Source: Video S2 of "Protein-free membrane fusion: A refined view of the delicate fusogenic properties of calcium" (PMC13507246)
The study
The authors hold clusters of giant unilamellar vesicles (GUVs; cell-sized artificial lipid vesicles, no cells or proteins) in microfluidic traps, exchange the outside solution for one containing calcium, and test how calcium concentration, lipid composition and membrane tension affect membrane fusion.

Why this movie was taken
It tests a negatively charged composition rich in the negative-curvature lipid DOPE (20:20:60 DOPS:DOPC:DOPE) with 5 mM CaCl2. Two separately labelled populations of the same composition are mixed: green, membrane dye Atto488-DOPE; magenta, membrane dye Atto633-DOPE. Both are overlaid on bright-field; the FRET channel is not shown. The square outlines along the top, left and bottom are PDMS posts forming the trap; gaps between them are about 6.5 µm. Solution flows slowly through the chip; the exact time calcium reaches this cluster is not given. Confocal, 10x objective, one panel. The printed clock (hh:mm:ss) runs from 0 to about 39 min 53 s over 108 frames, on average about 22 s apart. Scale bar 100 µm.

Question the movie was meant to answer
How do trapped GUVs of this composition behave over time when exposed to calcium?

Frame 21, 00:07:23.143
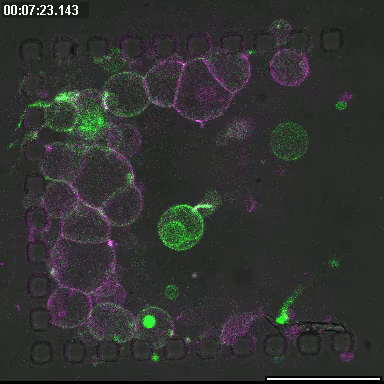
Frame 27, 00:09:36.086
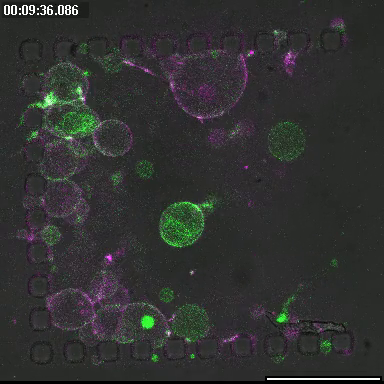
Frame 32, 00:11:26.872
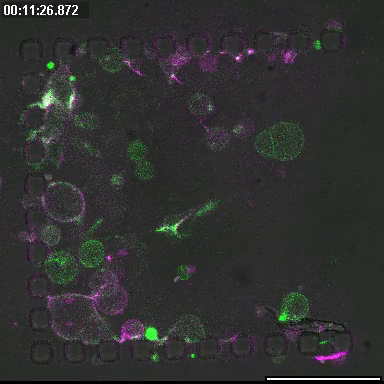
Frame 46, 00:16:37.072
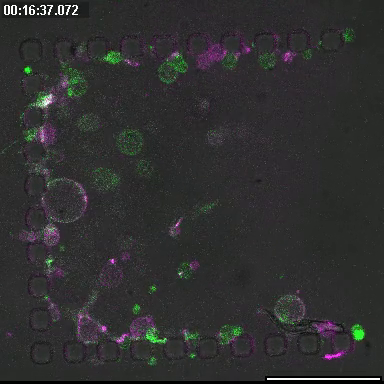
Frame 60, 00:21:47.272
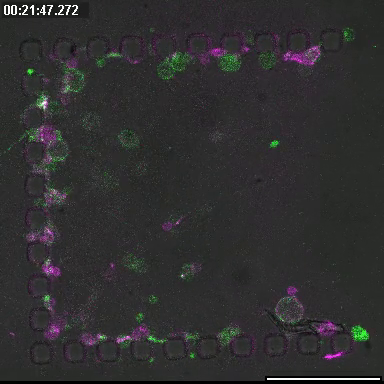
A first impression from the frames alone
Late fusion product mixes its lipids more slowly than an early one, although it is smaller. Seen: the wide vesicle that opened by 1:28 is round and evenly mixed by 2:12. The roughly 25 µm product that opened by 13:39 is still a teardrop with an Atto633-rich tip at 14:24 and evens out only by about 15:30. Established: diffusive mixing time on one continuous fluid membrane scales with radius squared, so the smaller vesicle should mix several times faster. Inference: after about 12 more minutes in calcium, lipid mobility may be much lower (PS–calcium condensation or partial solidification). Alternatively, a narrow neck limits exchange. Both would mean that the state of the membrane changes during the experiment, not only its tension.

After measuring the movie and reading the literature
Slow dye mixing in late vesicle not shown
One small vesicle that fused late did start as a two-coloured teardrop, but along its edge both dyes fell to near their final unevenness by the second frame after fusion, and the one early vesicle used for comparison is not a clean reference, so the movie does not show that the membrane became less fluid.

When two giant vesicles of different colours fuse, their lipids spread over one shared membrane, at a pace set by lipid mobility and by size squared. The first reader saw a late product stay two-coloured longer than a larger early one and suspected that calcium had stiffened the membrane.

The decisive tests cannot be run here: there is no FRAP, no z-stack, no per-vesicle FRET series and no second late event. The comparison is one event against one.

The late event is real. A magenta vesicle by a green one (frames 36-37) becomes part of one teardrop at frame 38, round by frame 43. The product is about 32 um across and the early one about 44 um, so diffusion alone predicts about a twofold difference.

Its slowness is not established. On the rim, magenta contrast falls from 0.27-0.32 at frame 38 to 0.14-0.23 at frame 39, and green from about -0.5 to -0.2; a long-mixed vesicle scored the same way gives 0.09-0.18 in its cleaner frames. A sphere model with D = 5 um2/s fits the first two frames, while D = 1-2 predicts far more contrast. Against this, the whole-area magenta slope decays with tau about 95 s, nominal D 0.5-2.4 um2/s, the interior dipole stays high for several frames, and rim noise is about 0.11. A modest slowing is not excluded. The longest-lasting green asymmetry comes largely from a patch on the fibre that predates fusion. In the paper's Fig. 4 this vesicle is an even FRET ring at 15:48, an end state rather than a rate.

The early vesicle is a poor yardstick. Its interior gradient falls from 0.75 to 0.17 and then rises to 0.57, its mean magenta changes, and it is much bigger by frame 8. Its contacts were whitened before fusion, and Fig. S7 shows trap FRET climbing steeply over those minutes. Pure diffusion would need D about 9-17 um2/s, so premixing, flow or overlap probably helped; which one is untested.

Slow rounding says little: one single-coloured product in mmc4 stays oval over ten minutes. No colour-gradient fusion was seen in 0 of 3 other movies' sampled frames.

The paper reports the cascade, not mixing speed. Calcium rigidifying PS bilayers is published by another method; slow exchange in hemifused giant vesicles is too. No neck is visible, but one blurred plane cannot exclude it.

Conclusion: a brief two-coloured teardrop is confirmed once; abnormal slowness and a changed membrane state are not supported.

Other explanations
1. Calcium-PS stiffening lowered mobility between 2 and 14 min (about 12%). For: whole-area nominal D 0.5-2.4; Ca2+ rigidifies PS bilayers at neutral pH. Against: early drop in rim contrast of both dyes; 1 event against 1; calcium history of the late-arriving vesicles unknown.
2. Narrow neck or hemifused tip (about 10%). For: two-coloured tip; arrested hemifused pairs exchange lipid slowly. Against: no waist or septum visible, frames 38-43. One blurred plane cannot exclude a neck out of plane.
3. Early vesicle only looks fast because of premixing, further merging, flow or overlap. Changing content and size are seen; which of these is the cause is untested. Compatible with the best account.
4. Imaging artefact or overlap of two vesicles (about 8%). Background is stable and no repeated frames in 35-46; part of the lasting green asymmetry is the patch.

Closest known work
PMC13507246 (source, opened): same movie; fusion cascade, bursting and trap-averaged FRET, no mixing rate.
PMC9775051 (opened, passages; nearest to the proposed mechanism): Ca2+ slows relaxation near the carbonyls in POPC:PS liposomes at neutral pH, largest step already at 10 mM. Same direction; differs in local Laurdan relaxation, no lateral diffusion, ageing or fusion.
PMC5374201 (opened, passages; nearest to the measurement): FRAP between hemifused SNARE giant vesicles, 0.18 um2/s and 71 s, against 7-10 um2/s cited for POPC. Differs in proteins, arrest and no calcium.
PMC7441142 (search opening only): local Ca2+ on PS-containing giant vesicles generates internal vesicles.
Left as new: nothing shown. A fall in lateral mobility with time in calcium would be new relative to these, but is untested here.

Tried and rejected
Whole-area green asymmetry as a mixing measure: dominated by the patch. Interior-only late dipole: noisy, no clear end point; it counts against the fast reading and is reported. Large lower-right early vesicle as second control: inner magenta vesicle contaminates it. Partner volume/area balance: magenta partner out of focus. Early rim arcs: neighbours overlap at frames 5-6. Other mixed-colour contacts, frames 10-17 and 22-33: they change, burst or lack a gradient. Magenta vesicle at this product, frames 59-108: remains separately coloured, no mixing to time. First draft's statement that tip green reaches its final level in one frame was too strong and is narrowed.

